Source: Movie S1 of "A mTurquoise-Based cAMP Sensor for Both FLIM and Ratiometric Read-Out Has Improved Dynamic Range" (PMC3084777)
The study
The authors build a cAMP sensor in which part of the cAMP-binding protein Epac1 sits between a cyan donor, mTurquoise, and a yellow double-Venus acceptor, and test it in living cells by fluorescence lifetime imaging (FLIM) and ratio imaging. cAMP binding changes the sensor's shape and so its FRET; FRET shortens the donor lifetime.

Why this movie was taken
To test the sensor in time-lapse frequency-domain FLIM (about 75 MHz, room temperature). The cells are Hek293 according to the text. During the recording they receive IBMX plus forskolin, drugs used to raise cAMP maximally. Top row: mTurquoise intensity (grey), phase lifetime map, Tau(phi), the map overlaid with intensity, and its histogram. Bottom row: printed mean lifetimes and colour keys, then the same for modulation lifetime, Tau(mod). Colour gives lifetime from 1.7 ns (dark blue) through purple, red, orange and yellow to 3.7 ns (white); in overlays brightness gives intensity. Frame interval, moment of drug addition and spatial scale are not given.

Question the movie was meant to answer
Does the donor lifetime change when the drugs are added, in which direction, how much, and similarly in all cells?

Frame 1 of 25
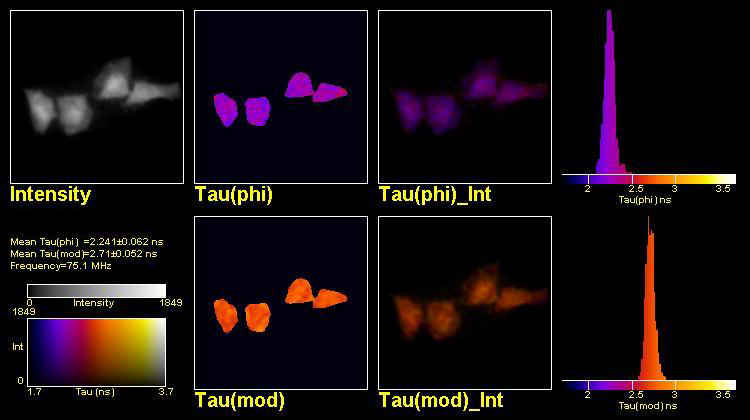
Four neighbouring HEK293 cells hold their cAMP where synthesis by adenylyl cyclase balances breakdown by phosphodiesterases. The sensor reads that balance because its Epac1 segment is, from other work, folded when empty, keeping mTurquoise close to the double-Venus acceptor, and opens when cAMP binds. Forskolin will drive the cyclases directly while IBMX blocks phosphodiesterases, so cAMP should climb, and opening of the sensor should relieve FRET and lengthen the donor lifetime.

For now the sensor appears mostly closed, consistent with low resting cAMP, probably before the drugs act. Mean Tau(phi) is 2.241 ns and Tau(mod) 2.71 ns, well below the nearly 4 ns reported for mTurquoise without an acceptor, so the donor is losing much of its energy to Venus. Because Tau(phi) is shorter than Tau(mod), the donor decay is not single-exponential; sensors probably exist in several conformations, some perhaps with immature acceptors.

The cells differ in brightness, and so probably in sensor content or thickness, yet share nearly one lifetime, with narrow single peaks (±0.062 and ±0.052 ns). Their resting sensor state is therefore similar. Slightly longer Tau(phi) at one cell's thin, tapered end could be local cAMP, but dim signal there makes background a likelier cause.

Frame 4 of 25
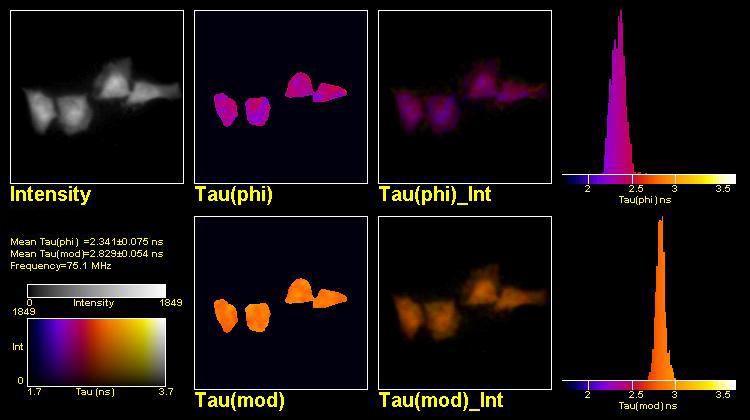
CAMP is now rising in all four cells, most likely because forskolin has begun to drive adenylyl cyclase while IBMX blocks breakdown, although the moment of addition is not marked. The lifetimes first hold steady, at 2.235 and 2.712 ns in frame 2, so the cells were still at rest. They then climb over two successive frames to a Tau(phi) of 2.341 and a Tau(mod) of 2.829 ns. That is far more than the earlier flicker, and the direction is the one expected if cAMP binding opens Epac1 and relieves FRET to Venus.

The donor also begins to brighten: mTurquoise intensity holds through frame 2, then rises by about 5% on the display, without any cell moving. A donor relieved of FRET should emit more light as its lifetime lengthens, so this supports sensor opening rather than sensor loss or cell movement.

The whole Tau(mod) peak shifts with almost no widening, so the cells respond nearly together, as expected for drugs that bypass receptors. Tau(phi) spreads slightly (±0.075 ns). The second cell from the left keeps the shortest Tau(phi), as at rest, but its Tau(mod) is as long as any, so this is no evidence of a lag.

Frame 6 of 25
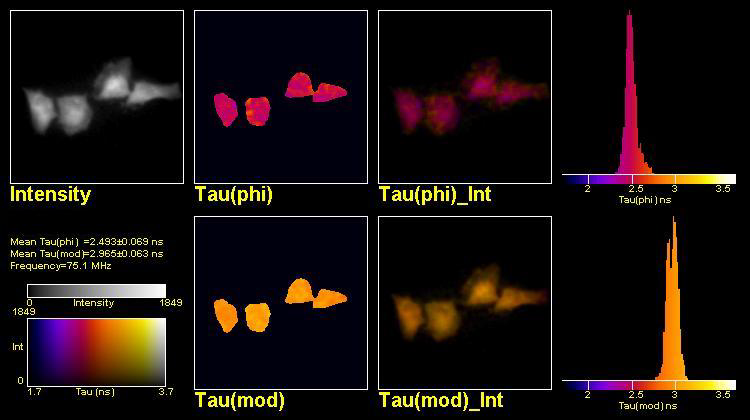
Cyclic AMP is still accumulating in all four cells, so synthesis continues to outpace breakdown and a growing share of the sensors is probably held open. Tau(phi) climbs from 2.341 through 2.406 to 2.493 ns and Tau(mod) from 2.829 through 2.887 to 2.965 ns. The second step is slightly larger than the first, so the sensor is not yet near saturation. Displayed mTurquoise brightness has meanwhile risen to about 11% above rest, as expected of donors freed from FRET. The drugs may still be mixing in and entering the cells, which would make the early rise gradual.

The cells rise together but not identically: the Tau(mod) peak now splits into two close tips just below 3 ns, because the two middle cells (about 3.0 ns) run ahead of the outer two (about 2.93 ns). Small differences in cyclase, remaining phosphodiesterase activity or drug access could explain this. The second cell from the left carries scattered long Tau(phi) patches; this patchiness is probably largely measurement noise rather than local cAMP pools.

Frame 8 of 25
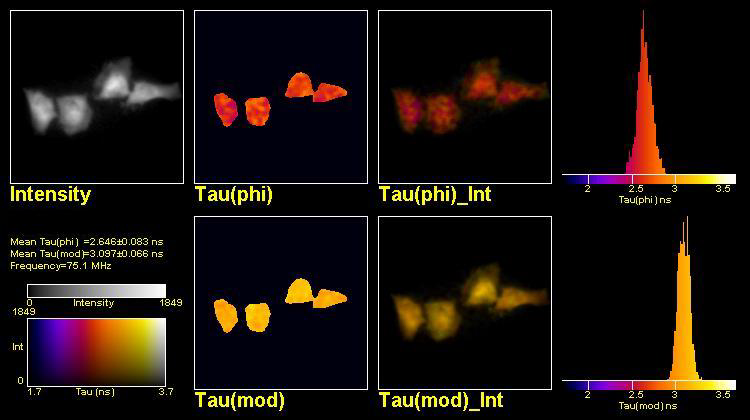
The four cells keep accumulating cAMP at an almost unchanged pace: Tau(phi) rises from 2.493 through 2.563 to 2.646 ns and Tau(mod) from 2.965 through 3.028 to 3.097 ns. These steps match the earlier ones, so the sensor pool shows no sign of saturating, if frames are evenly spaced. Steady opening fits cyclases kept active by forskolin while IBMX holds back breakdown. It need not mean that cAMP itself rises linearly, because sensor occupancy follows cAMP along a binding curve.

Both lifetimes are now about 0.4 ns above rest, too large and too sustained for noise, and displayed donor brightness is up by nearly a fifth, as relief of FRET predicts.

The two middle cells still lead and the outer two trail in both lifetimes; the leftmost cell has the shortest Tau(phi). The lag is probably real and has not closed. The middle cells average about 3.15 ns in Tau(mod) against 3.05 ns in the outer ones, a slightly wider gap than in frame 6, and the Tau(mod) peak is still broad (±0.072, then ±0.066 ns). At the present pace this is only about one and a half frames, so the cells differ modestly in timing, not in direction.

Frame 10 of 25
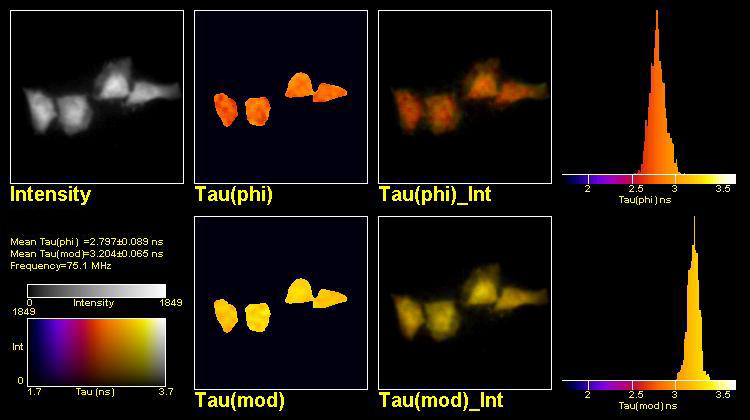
Cyclic AMP continues to open the sensor in all four cells, and donors relieved of FRET contribute a growing share of the mTurquoise signal, which is now displayed about 25% brighter than at rest. Tau(phi) rises from 2.646 through 2.716 to 2.797 ns, as fast as before, whereas Tau(mod) goes from 3.097 through 3.159 to 3.204 ns, its last step the smallest since the rise began. One short step is not yet a plateau.

The gap between the two lifetimes has narrowed from about 0.47 ns at rest to 0.41 ns, so the donor decay is becoming more uniform. That would be expected if open sensors are replacing a mixed closed population. Tau(mod) weights long-lived donors more heavily, so it should flatten slightly ahead of Tau(phi).

The two middle cells still lead, by about 0.09 ns in Tau(mod), and the leftmost cell retains the shortest Tau(phi). Tau(mod) spread is unchanged (±0.065 ns), so the laggards keep pace rather than stalling.

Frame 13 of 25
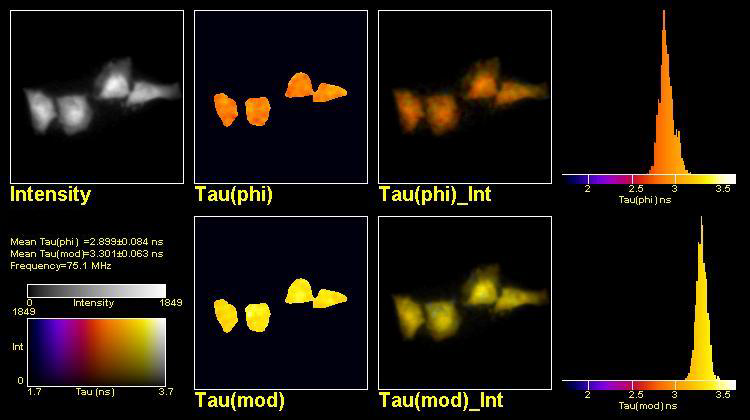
The sensor is still opening in all four cells, but at about half its former pace, so the response is starting to level off. Tau(phi) goes from 2.797 through 2.829 and 2.869 to 2.899 ns, and Tau(mod) from 3.204 through 3.249 and 3.276 to 3.301 ns. Steps are now about 0.03 ns, against 0.06 to 0.08 ns before, if frames are evenly spaced. Donor brightening slows with them. Probably most Epac1 segments already hold cAMP and few closed sensors remain; a slowing of cAMP accumulation itself would look the same.

Both lifetimes slow together and their gap stays near 0.40 ns, so the donor decay is still mixed.

The leftmost cell has nearly closed its gap in Tau(phi), but in Tau(mod) it still trails the middle cells by about 0.07 ns. It is catching up, as expected for a late start rather than a weaker response, but has not finished. The rightmost cell shows the longest Tau(phi), as it did at rest, while its Tau(mod) is slightly behind the middle cells, so this looks like a fixed measurement offset rather than a lead.

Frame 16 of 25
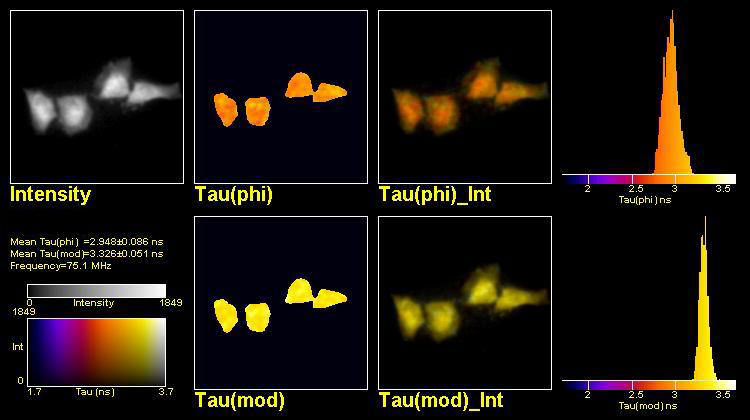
The sensor is close to a plateau in all four cells: cAMP-bound, open Epac1 now probably dominates, leaving few closed sensors to recruit. Over three frames Tau(phi) gains only about 0.05 ns, from 2.899 to 2.948 ns, with a brief dip to 2.917, and Tau(mod) goes from 3.301 to 3.326 ns with no gain in the last step. Single steps are now no larger than the measurement flicker, so only the slowing trend is meaningful. cAMP may still be rising unseen above the sensor's range, or synthesis may have come into balance with residual breakdown and export; lifetime alone cannot separate these.

The cells are also converging. Tau(mod) spread shrinks from ±0.063 to ±0.051 ns, back to its resting value, so the late starters have essentially caught up, as expected if a common ceiling limits them. Tau(phi) stays broad (±0.086 ns), but its patches shift between frames and are probably mostly noise. Because both lifetimes remain below that of free mTurquoise, open sensors probably retain some FRET.

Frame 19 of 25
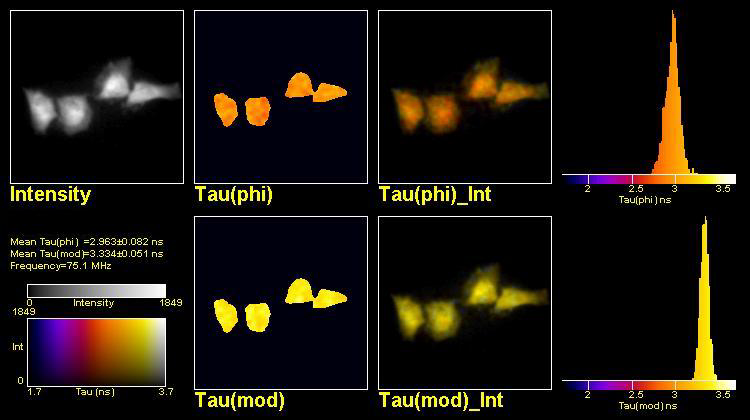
The sensor has reached a plateau in all four cells and stays there: Tau(mod) ends at 3.334 ns in two successive frames, and Tau(phi), after a brief excursion to 2.987 ns, settles at 2.963 ns. That excursion is not matched by Tau(mod), so it is probably measurement noise rather than a pulse of cAMP.

From rest, the donor lifetime has lengthened by about 0.72 ns in Tau(phi) and 0.62 ns in Tau(mod). mTurquoise brightness has levelled off too, displayed about 35% above rest in the same four unmoved cells, as expected when less donor energy goes to Venus. Nothing falls back, as expected if IBMX keeps phosphodiesterases from clearing cAMP while forskolin holds the cyclases active. In other HEK293 recordings this drug pair is taken to saturate Epac sensors (PMC2271053), so a modest fall in cAMP could go unseen here.

Tau(mod) spread stays at its resting value (±0.051 ns), so the cells share one ceiling, probably set by the open sensor's own residual FRET rather than by each cell's cAMP. Shorter Tau(phi) patches in the second cell from the left have no Tau(mod) counterpart, and are probably noise.

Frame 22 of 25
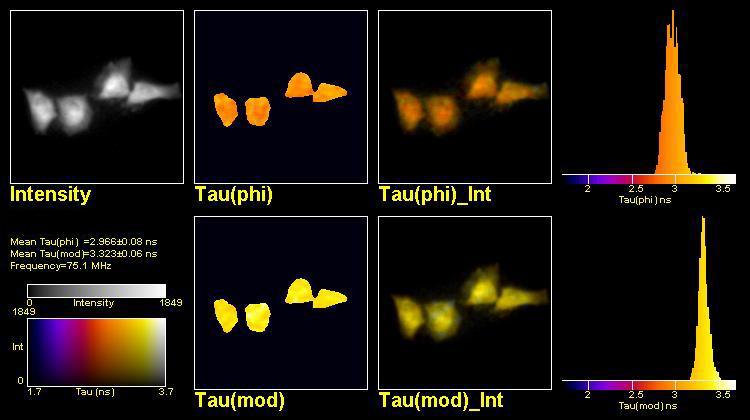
The cells hold the plateau: cAMP-bound, open Epac1 still dominates in all four, with no sustained fall that would point to cAMP clearance or sensor closing. Tau(phi) wanders from 2.963 through 2.948 and 2.936 back to 2.966 ns, while Tau(mod) stays at 3.333 to 3.335 ns and then slips to 3.323 ns. The two move in opposite directions in the last step, so neither change is good evidence of altered cAMP. Continued cyclase drive with phosphodiesterases blocked probably sustains this state, although a saturated sensor would hide modest changes in cAMP.

The second cell from the left now shows longer Tau(mod) patches while the leftmost cell dips slightly, widening the overall spread from about ±0.051 to ±0.060 ns. Tau(phi) drifts up slightly in all four cells, not in this cell alone, so the patches are probably measurement variation rather than a late extra response.

Donor brightness is steady and stays well above its resting level. Donor bleaching or sensor loss would have dimmed the cells instead, so the long lifetimes are better explained by donors still freed from FRET.

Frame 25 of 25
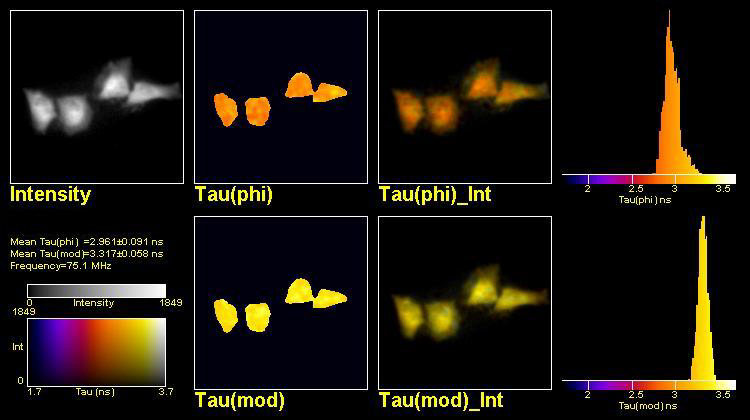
The four cells end the recording with their sensors still open and cAMP-bound, because nothing in the last frames suggests that breakdown is overtaking synthesis. Tau(phi) stays between 2.955 and 2.967 ns and Tau(mod) between 3.316 and 3.331 ns, ending at 2.961 and 3.317 ns; these shifts are within the flicker. The long Tau(mod) patches in the second cell from the left have faded, supporting measurement variation.

The rightmost cell shows longer Tau(phi) toward its tapered end, giving the histogram a tail (±0.091 ns). Tau(mod) lacks a matching tail, and this dimmer end already read slightly longer at rest, so background or another measurement offset is likelier than a local cAMP pool.

Overall, the donor lifetime lengthened by about 0.72 ns in Tau(phi) and 0.61 ns in Tau(mod), in the same direction and to nearly the same level in all four cells, with small differences in timing. Donor brightness rose with it in every cell and remains high. This fits cAMP relieving FRET, but without washout the movie cannot show reversibility.

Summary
In these HEK293 cells, adenylyl cyclases make cAMP and phosphodiesterases destroy it. The sensor's Epac1 segment probably opens when it binds cAMP, moving mTurquoise away from Venus, so reduced FRET lengthens donor lifetime. Frame interval is unknown, so times are frame numbers. At rest (frames 1–2) Tau(phi) was about 2.24 ns and Tau(mod) 2.71 ns, consistent with mostly closed sensors and low cAMP. The rise began after frame 2, presumably once forskolin drove the cyclases and IBMX blocked breakdown. It ran steadily through frame 10, passing halfway around frame 7, then slowed by frame 13 (2.899 and 3.301 ns). A plateau followed by about frames 15–17 and held to frame 25 (2.961 and 3.317 ns). mTurquoise brightness rose along the same course in all four cells, to about 35% above rest on the display, as expected of a donor freed from FRET. The two middle cells led the outer two by about one to one and a half frames during the rise, but all four converged. The plateau probably reflects a nearly fully open sensor, since these drugs are taken to saturate Epac sensors in HEK293 cells (PMC2271053), although a new balance of synthesis and breakdown is also possible.

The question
The movie answers it clearly for direction, size and similarity. Donor lifetime lengthened by about 0.72 ns in Tau(phi) and 0.61 ns in Tau(mod), roughly 32% and 22%. Frames 1, 6, 13 and 19 show the progression, and frame 25 shows that it lasts. All four cells responded alike in direction and final level: the Tau(mod) distribution shifts as a whole and is narrow at both ends (±0.052 ns at rest, ±0.058 ns at the end), widening only during the rise (±0.072 ns in frame 7) while the outer cells lag. The parallel donor brightening argues against sensor loss or donor bleaching. The link to drug addition is only partly shown, because addition is unmarked and there is no vehicle control, cAMP-insensitive sensor or washout. Acceptor bleaching could also lengthen lifetime and brighten the donor, but the flat start and steady plateau make it unlikely. Four cells are also a small sample.

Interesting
The middle cells ran ahead of the outer two in both lifetimes, by about 0.09 ns in Tau(mod) around frames 8–10, and the gap closed only near the plateau. This could reflect differences in cyclase or phosphodiesterase activity, or only in drug access. Confidence is fairly high that the lag is real, but low for its cause. Fast perfusion with a tracer dye, or uncaging cAMP, could separate these.

Tau(phi) stays shorter than Tau(mod), although their gap shrinks from 0.47 to 0.36 ns. Free mTurquoise decays almost as a single exponential of about 4.1 ns (PMC3487735), so sensors probably remain mixed even with cAMP abundant, perhaps in several conformations or with immature acceptors. Confidence is high for the gap, unless calibration is off, but low for its cause. Time-domain FLIM, donor-only controls and calibration with known cAMP would help.

Donor brightness may have risen more than either lifetime. The printed intensity key is not linear, and read through it the cells brighten by about half. Strongly quenched closed sensors emit few photons, so they would count little in an intensity-weighted lifetime but add much light once open. Confidence is low, because this depends on the display scale and on stable illumination. Raw intensities in donor and acceptor channels, with a cAMP-insensitive sensor alongside, would test it.

